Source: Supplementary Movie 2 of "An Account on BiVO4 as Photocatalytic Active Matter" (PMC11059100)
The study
A review of the authors' work on bismuth vanadate (BiVO4) microparticles as light-driven micromotors: how particles of different shapes are made, how they behave in liquid under light, and how they interact with each other, with passive objects and with living microorganisms.

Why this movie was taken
It belongs to the part on particles and microorganisms. A BiVO4 particle, most likely the star-shaped polycrystalline (stacked) type, is filmed in liquid with living yeast cells; the yeast species is not stated. Single-panel light microscopy, with no fluorescent marker. The dark, star-shaped object is the BiVO4 particle; the pale oval cells with dark outlines are yeast. The smaller dark objects are not identified. The related experiments used visible light; the exact illumination, any added fuel, the frame interval and the scale are not given for this movie, and no clock or scale bar is visible in the frames supplied.

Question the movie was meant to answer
How does a BiVO4 particle behave among yeast cells, and does it interact with them?

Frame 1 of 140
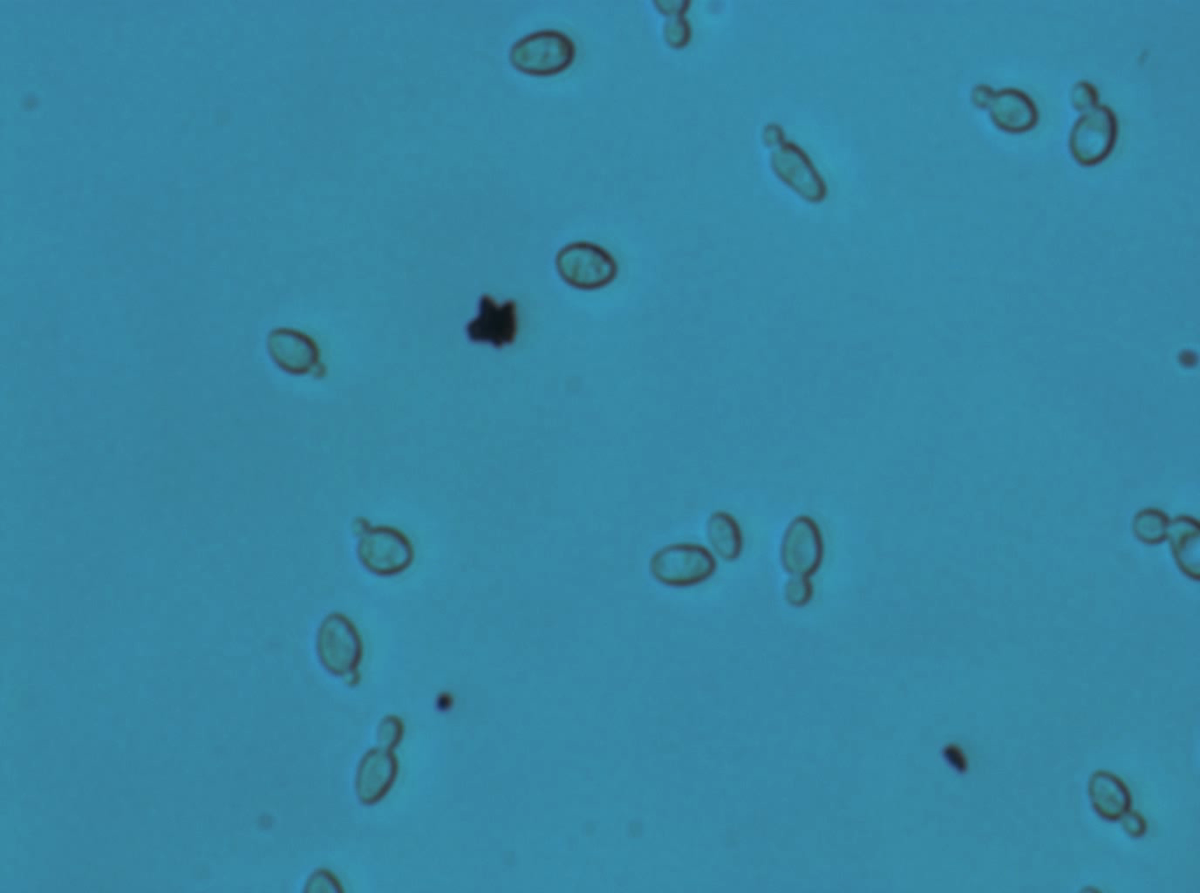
The yeast population here is dividing by budding: most of the mother cells carry a daughter, ranging from a tiny new bud to one approaching the mother's size, so the cells are at different points of the cell cycle and were growing recently. In budding yeasts generally, secretion and wall synthesis are focused at one site while the mother's stiff glucan and mannoprotein wall holds its oval shape; here the smooth outlines and intact, textured interiors show no sign of lysis. Yeast have no flagella, so any displacement of a cell must come from Brownian motion, flow, settling or a push or pull from outside.

The star-shaped BiVO4 particle, nearly as wide as a cell is long, is the potentially active partner. In other work, light absorbed by this semiconductor separates electrons and holes, whose surface reactions create chemical gradients that can drive fluid flow, propulsion and attraction of neighbours; they can also form reactive oxygen species that damage cells. The movie asks whether such a particle moves among yeast and captures, pushes or ignores them.

At this moment the particle touches no cell. Its nearest neighbour, an oval cell without a visible bud, lies about one cell length away, and the other yeast are scattered without gathering around it. A single frame cannot show whether the particle is already propelling itself.

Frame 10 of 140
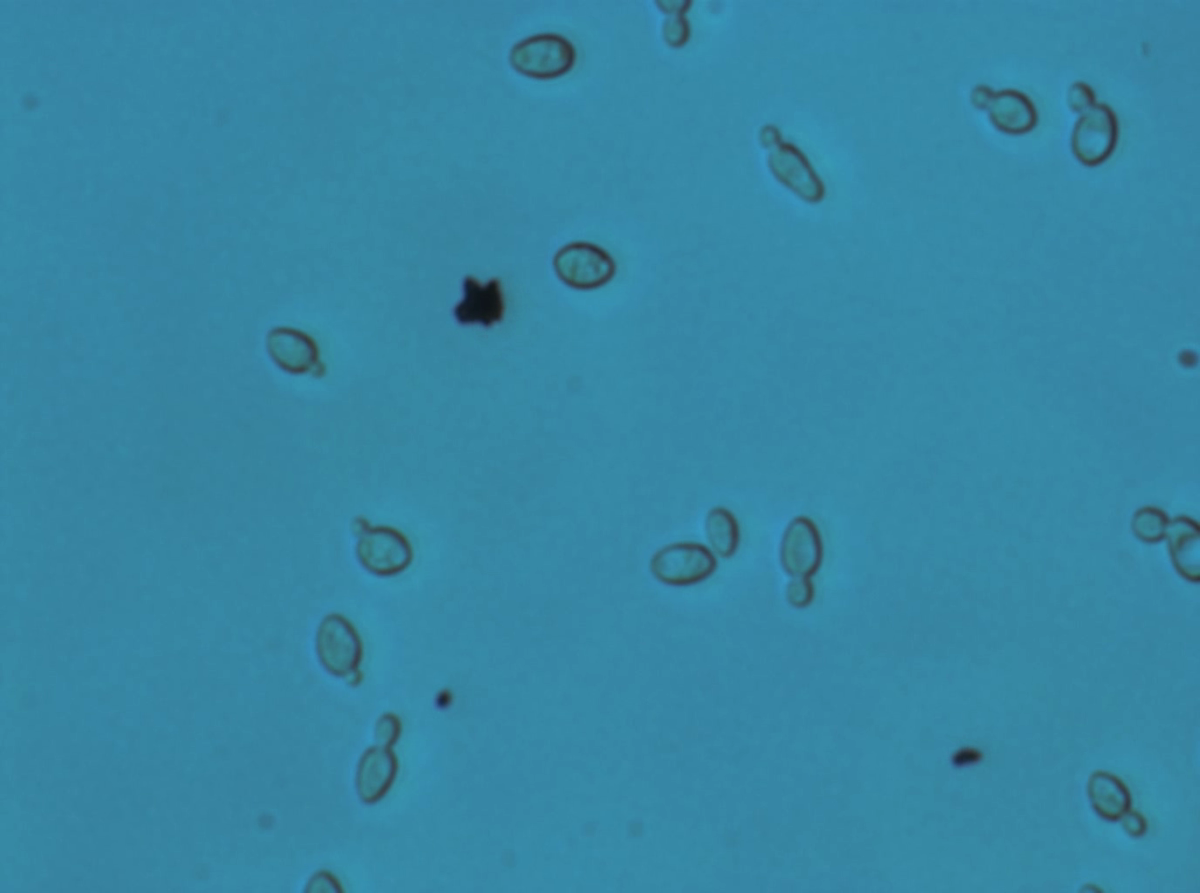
The BiVO4 star is moving independently of the yeast: it advances steadily along a nearly straight path, covering about half its own width, with little change in orientation. Bulk flow would carry the neighbours along, yet the cells only jitter slightly in place. Brownian motion is also unlikely, because a particle this large should wander less than the much smaller dark speck, which shows almost no net displacement. Self-propulsion is therefore the best reading, probably driven by uneven photochemical reactions across the irregular star and the fluid flow they generate along its surface. Without a dark control, the movie does not yet prove that light drives it.

The star passes the nearest unbudded cell at a roughly constant gap, and that cell is neither drawn in nor clearly pushed away, so any attraction is weak at this distance. A small elongated dark object turns through roughly 65 degrees and shifts by about a third of its length away from the star; thermal motion could do this, but so could weak activity of its own. The yeast keep intact outlines, and no bud growth is detectable.

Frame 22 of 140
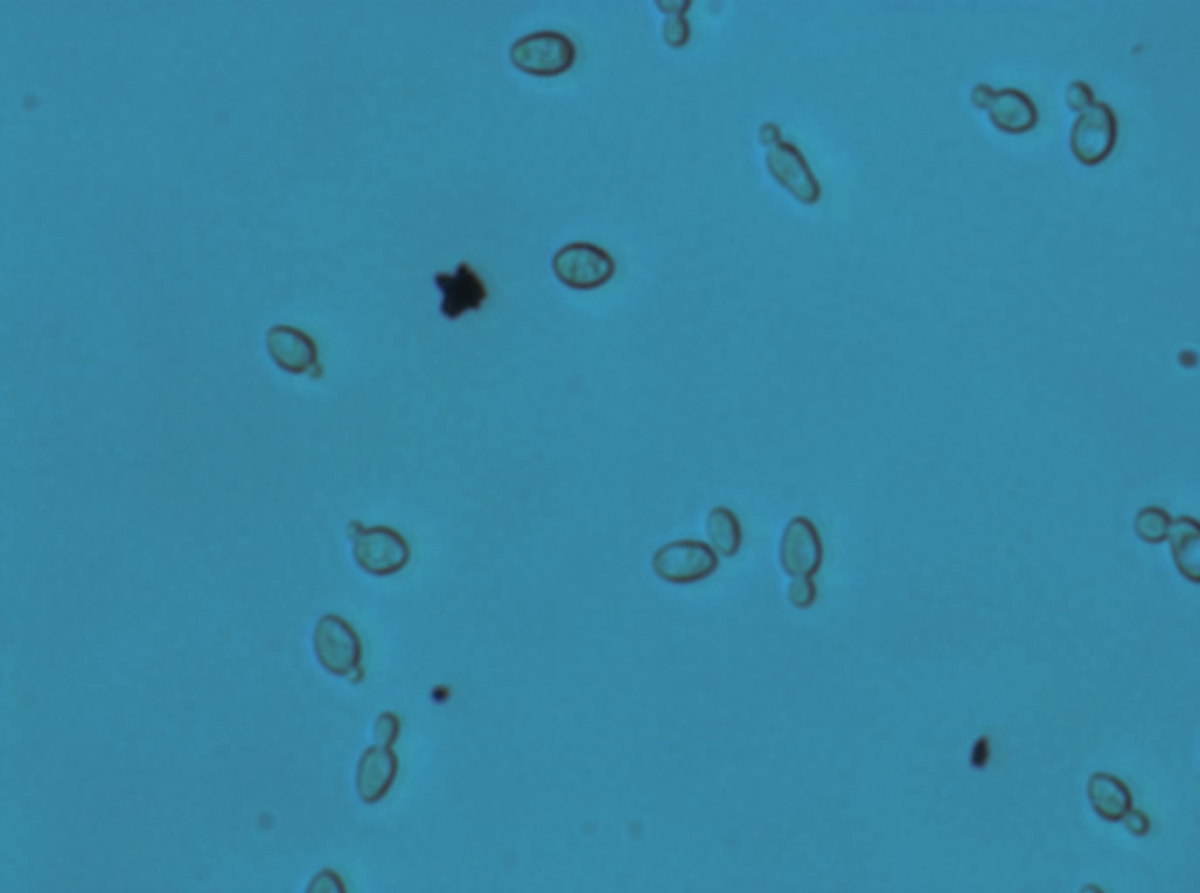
The BiVO4 star keeps moving, and its propulsion is now accompanied by turning. It advances about another half of its width, faster in the first half of the interval than in the second, while its arms rotate by about 30 degrees. Its course swings the same way by a similar amount, away from the unbudded yeast, so the thrust seems fixed to the particle's body and turns with it. An irregular particle can generate torque as well as thrust if its reactive faces drive fluid unevenly; curved paths are reported for single-crystal BiVO4 swimmers and expected of swimmers without a symmetry axis (PMC9403636). Rotational Brownian motion could contribute.

The star's gap to the unbudded yeast widens, and the cell stays almost where it was. Any attraction is therefore too weak to hold the particle or tow the cell. The small-budded cell ahead is slightly closer now but still out of contact, more than two cell lengths away, and it shows no directed response.

The small elongated dark object turns through nearly a quarter circle and shifts the opposite way to the star, which further argues against a shared current. Its steady drift makes weak activity possible, but thermal motion remains plausible. The yeast only jitter, with intact outlines.

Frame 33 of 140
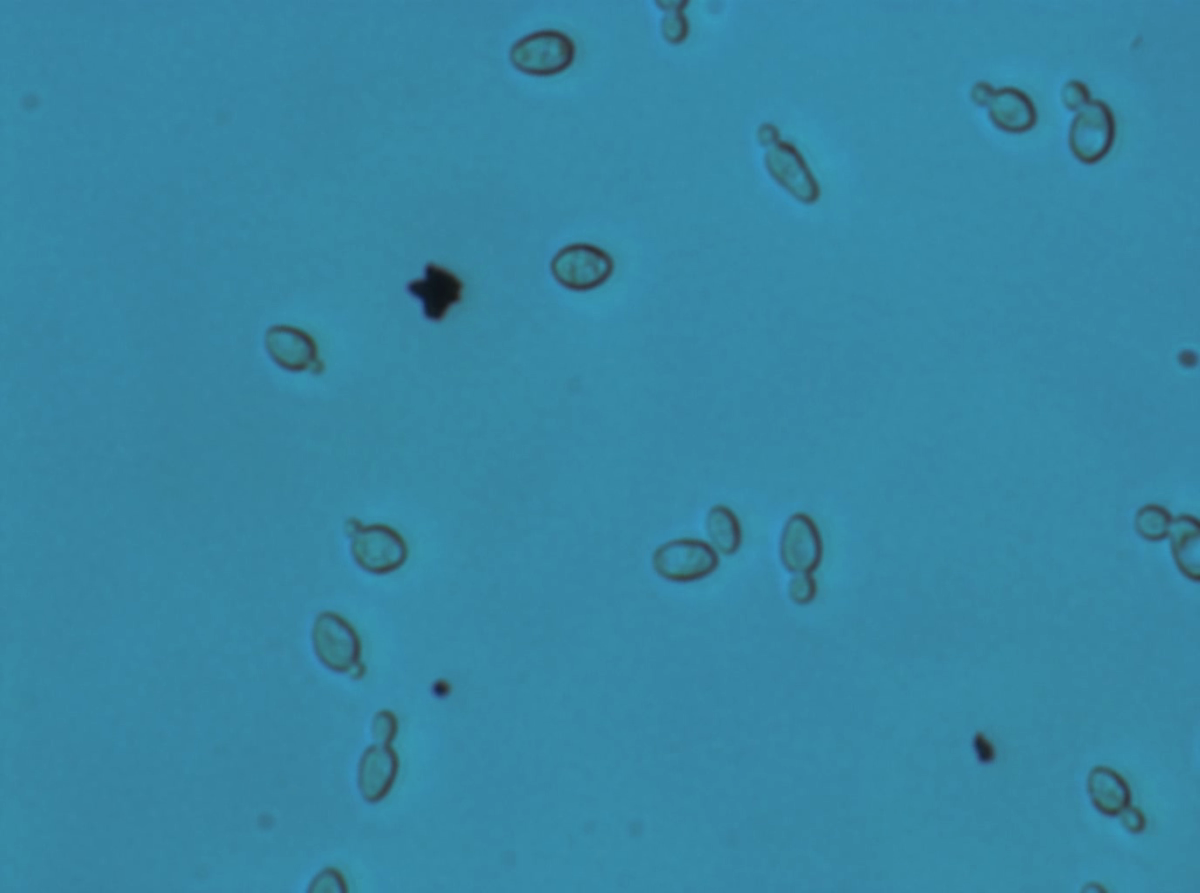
The BiVO4 star keeps propelling itself, covering about another half of its width, but its course is still swinging round. It rotates by roughly 20 degrees, mostly in the first half, and its direction of travel turns with it by about as much; it then holds its orientation, moves straight and somewhat faster. Since the start, body and course have each turned by about 60 degrees in the same sense, which fits thrust fixed to the particle, steered by its own torque. Over three intervals its displacement has added up rather than cancelling out, which strengthens the case for active motion over Brownian wandering. The torque from its uneven surface has probably faded while the thrust persists, although small changes in its contact with the floor could also alter its turning and speed.

The bend takes the star away from the unbudded yeast and more toward the side where the small-budded one lies, still about two cell lengths off and not yet straight ahead. At that range attraction is a weaker explanation than the star's own turning. Neither cell follows or retreats from the particle. Several yeast share only a tiny drift, much smaller than the star's advance, and their walls look intact. The small elongated object keeps turning with little net travel here. Its earlier run in one direction, longer than the smaller speck's, makes weak activity as likely as thermal motion.

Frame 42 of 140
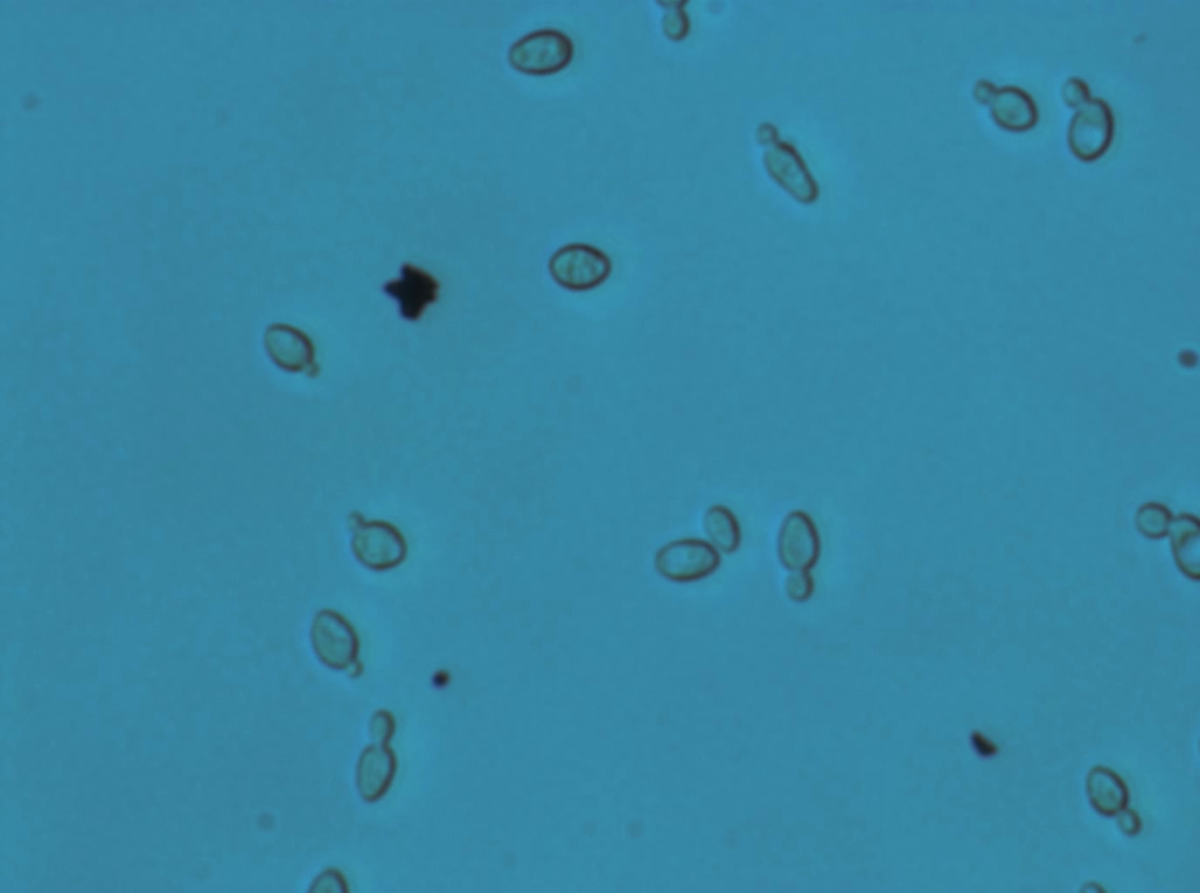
The BiVO4 star now moves by nearly pure translation. It covers a little under half its width at a fairly even pace and keeps almost the same orientation. This fits the earlier idea that its turning torque has faded while thrust persists, probably because one set of reactive faces keeps pumping fluid in a fixed direction relative to its body.

Its course still passes beside the small-budded yeast, now about one and a half cell lengths away, rather than bending toward it. That cell shifts no more than distant yeast do, so any chemical gradient or flow around the star is too weak at this range to pull or push it measurably. The unbudded cell left behind is not towed.

The smaller dark objects behave differently. The elongated one swings one way, then back and further, with little net travel, so in this interval rotational Brownian motion is enough to explain it. The round speck stays put, then shifts about half its width, probably thermally. Yeast outlines remain intact.

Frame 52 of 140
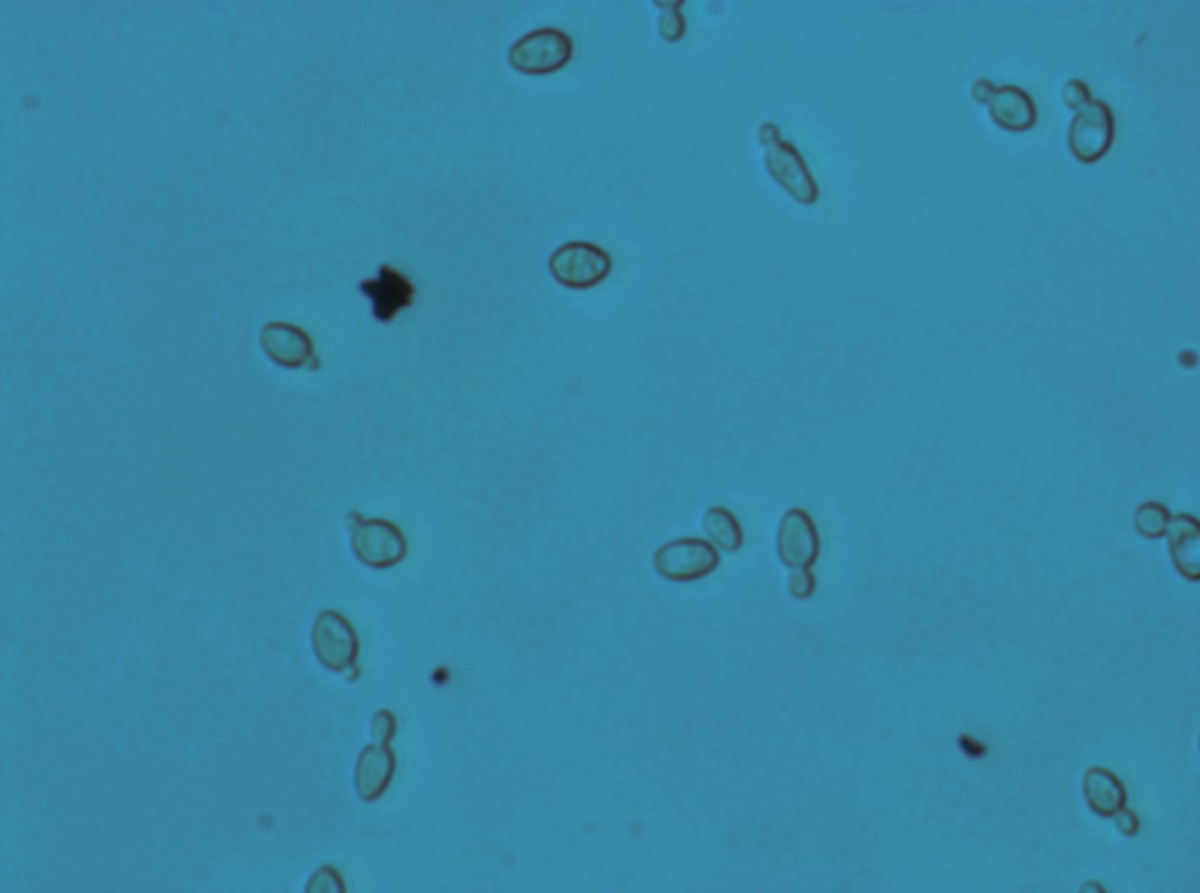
The BiVO4 star keeps propelling itself, advancing a little under half its width at an even pace, with only a small rotation of several degrees back the other way. Steady thrust with little torque has now lasted two intervals, probably because the same reactive faces keep dominating the flow around the particle, perhaps helped by the star resting stably against the floor.

The small-budded yeast now lies about one cell length from the star. The cell pivots by several degrees, its bud swinging a little toward the star while the mother's centre moves slightly away. This is not capture: the turn is within what Brownian rotation could produce, though weak flow from the approaching star could contribute. Other cells show only slight jitter, and the unbudded one is still not towed.

The elongated dark object shifts more than a third of its length in the star's direction, mostly late in the interval. It had earlier run the other way, so a common current is not carrying it. It travels farther than the smaller round speck, which purely thermal wandering would not favour; it may be weakly active, with a heading that changes as it turns.

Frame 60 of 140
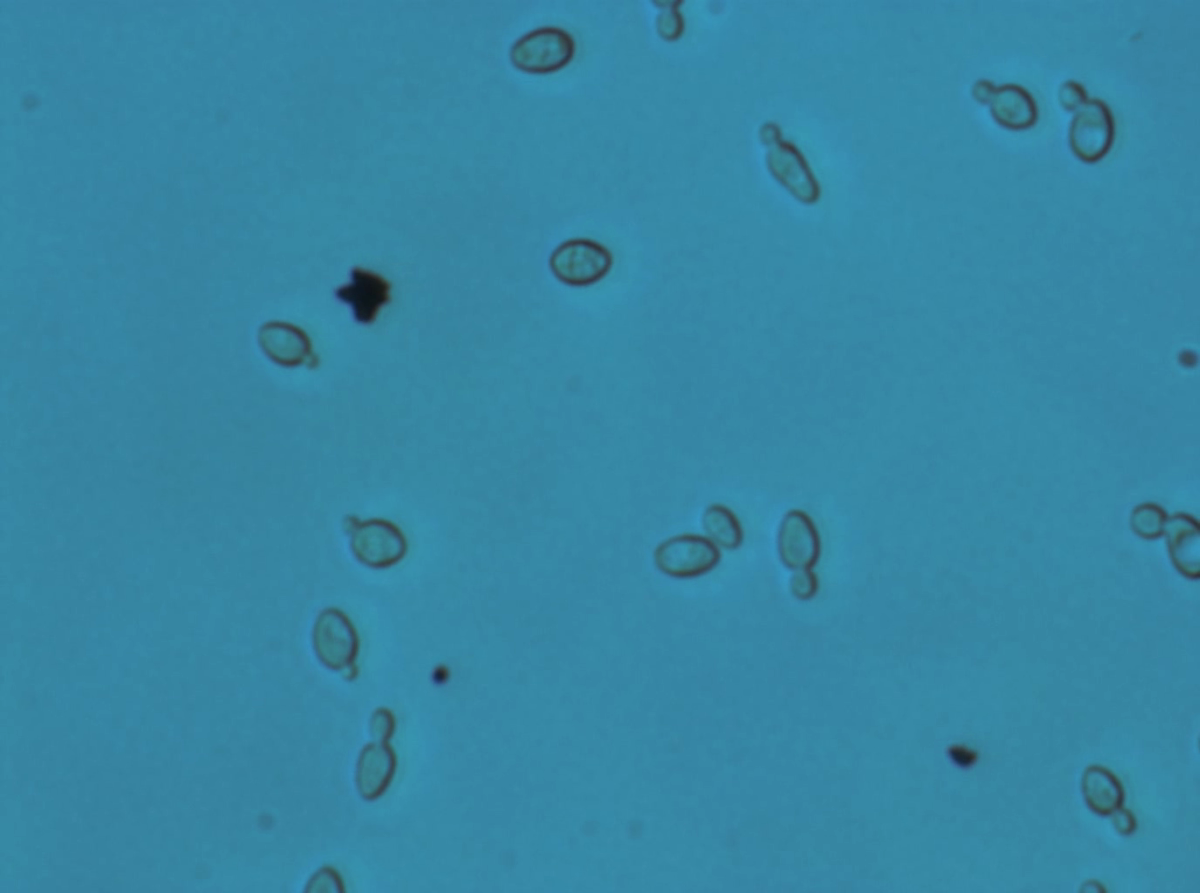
The BiVO4 star keeps propelling itself, advancing a little under half its width at an even pace. It turns by a little over 10 degrees, undoing the small backward turn of the previous interval, while its course stays almost level. Net torque over the three latest intervals is therefore low, so the flow pattern around its reactive faces is probably stable, with the same side still leading.

The useful test is now the small-budded yeast, because the star has narrowed the gap to roughly three quarters of a cell length. The mother barely shifts, and its bud hardly continues the earlier swing toward the star. That weakens the idea that flow from the star turned the cell and favours Brownian rotation. The star does not clearly veer toward the cell yet, so neither attraction nor repulsion is detectable even at this shorter range.

The elongated dark object moves about half its length and turns by a few tens of degrees, mostly late in the interval. This continues its previous drift, while the smaller round speck stays nearly in place, so weak activity is the likelier reading. The yeast remain intact.

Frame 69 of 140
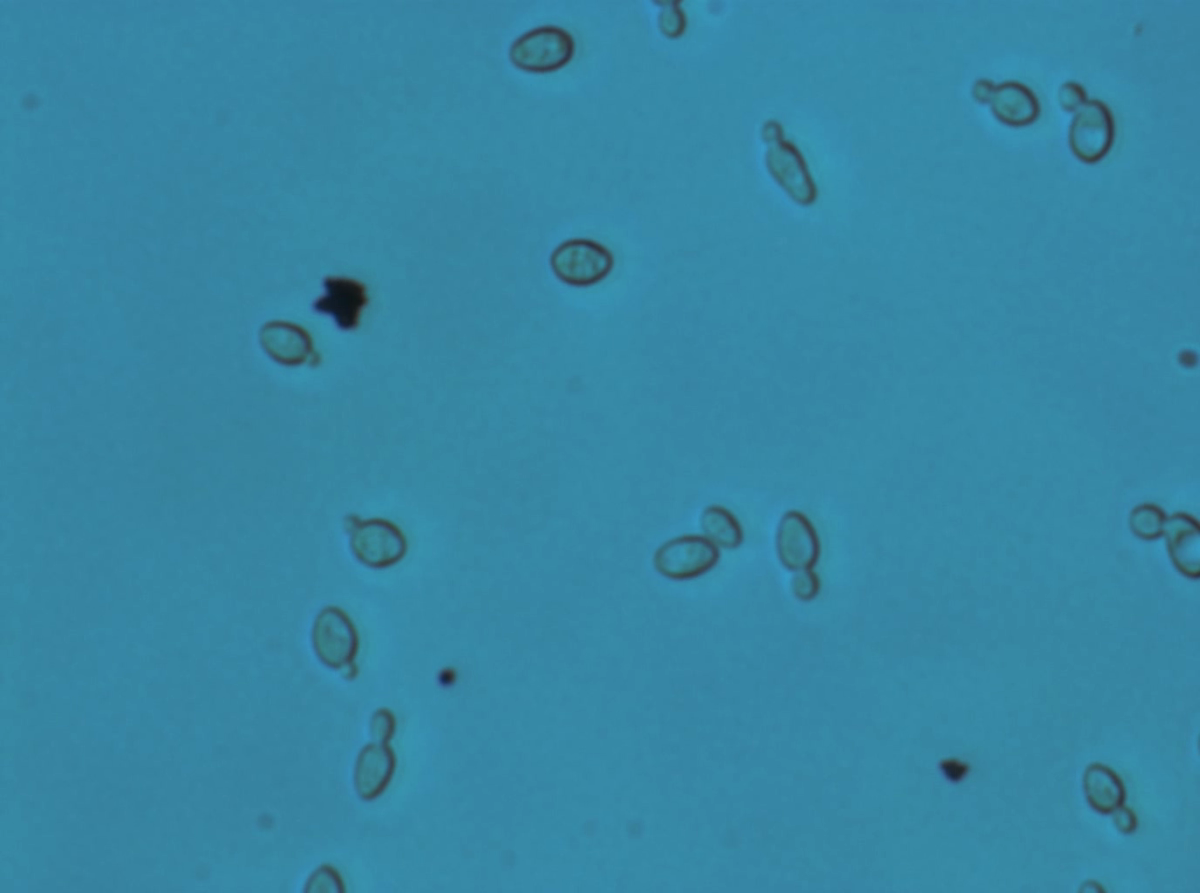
The BiVO4 star keeps propelling itself, and it is now entering close range of the small-budded yeast while its course bends toward it. It advances about 0.4 of its width at a steady pace, leaving a surface-to-surface gap of roughly a third of a cell length. It neither slows nor lunges, so neither strong repulsion nor sudden capture is acting yet. The star turns by about 14 degrees and its direction of travel swings the same way by 20 degrees or more, so it now heads almost straight at the cell. Its course turned with its body in the same way much earlier, far from this yeast, so its own torque can explain the bend. Rotational diffusion, or flow and attraction altered by the nearby cell, could also contribute, and one interval cannot separate them.

The yeast itself shifts no more than distant cells do, and its bud keeps its direction. Its stiff wall and outline look unchanged, although early oxidative damage would be invisible here.

The elongated dark object travels steadily for about half its length or more and appears to tilt. It has now kept going over several intervals, farther than the smaller speck, so it is probably weakly active, although its composition is unknown.

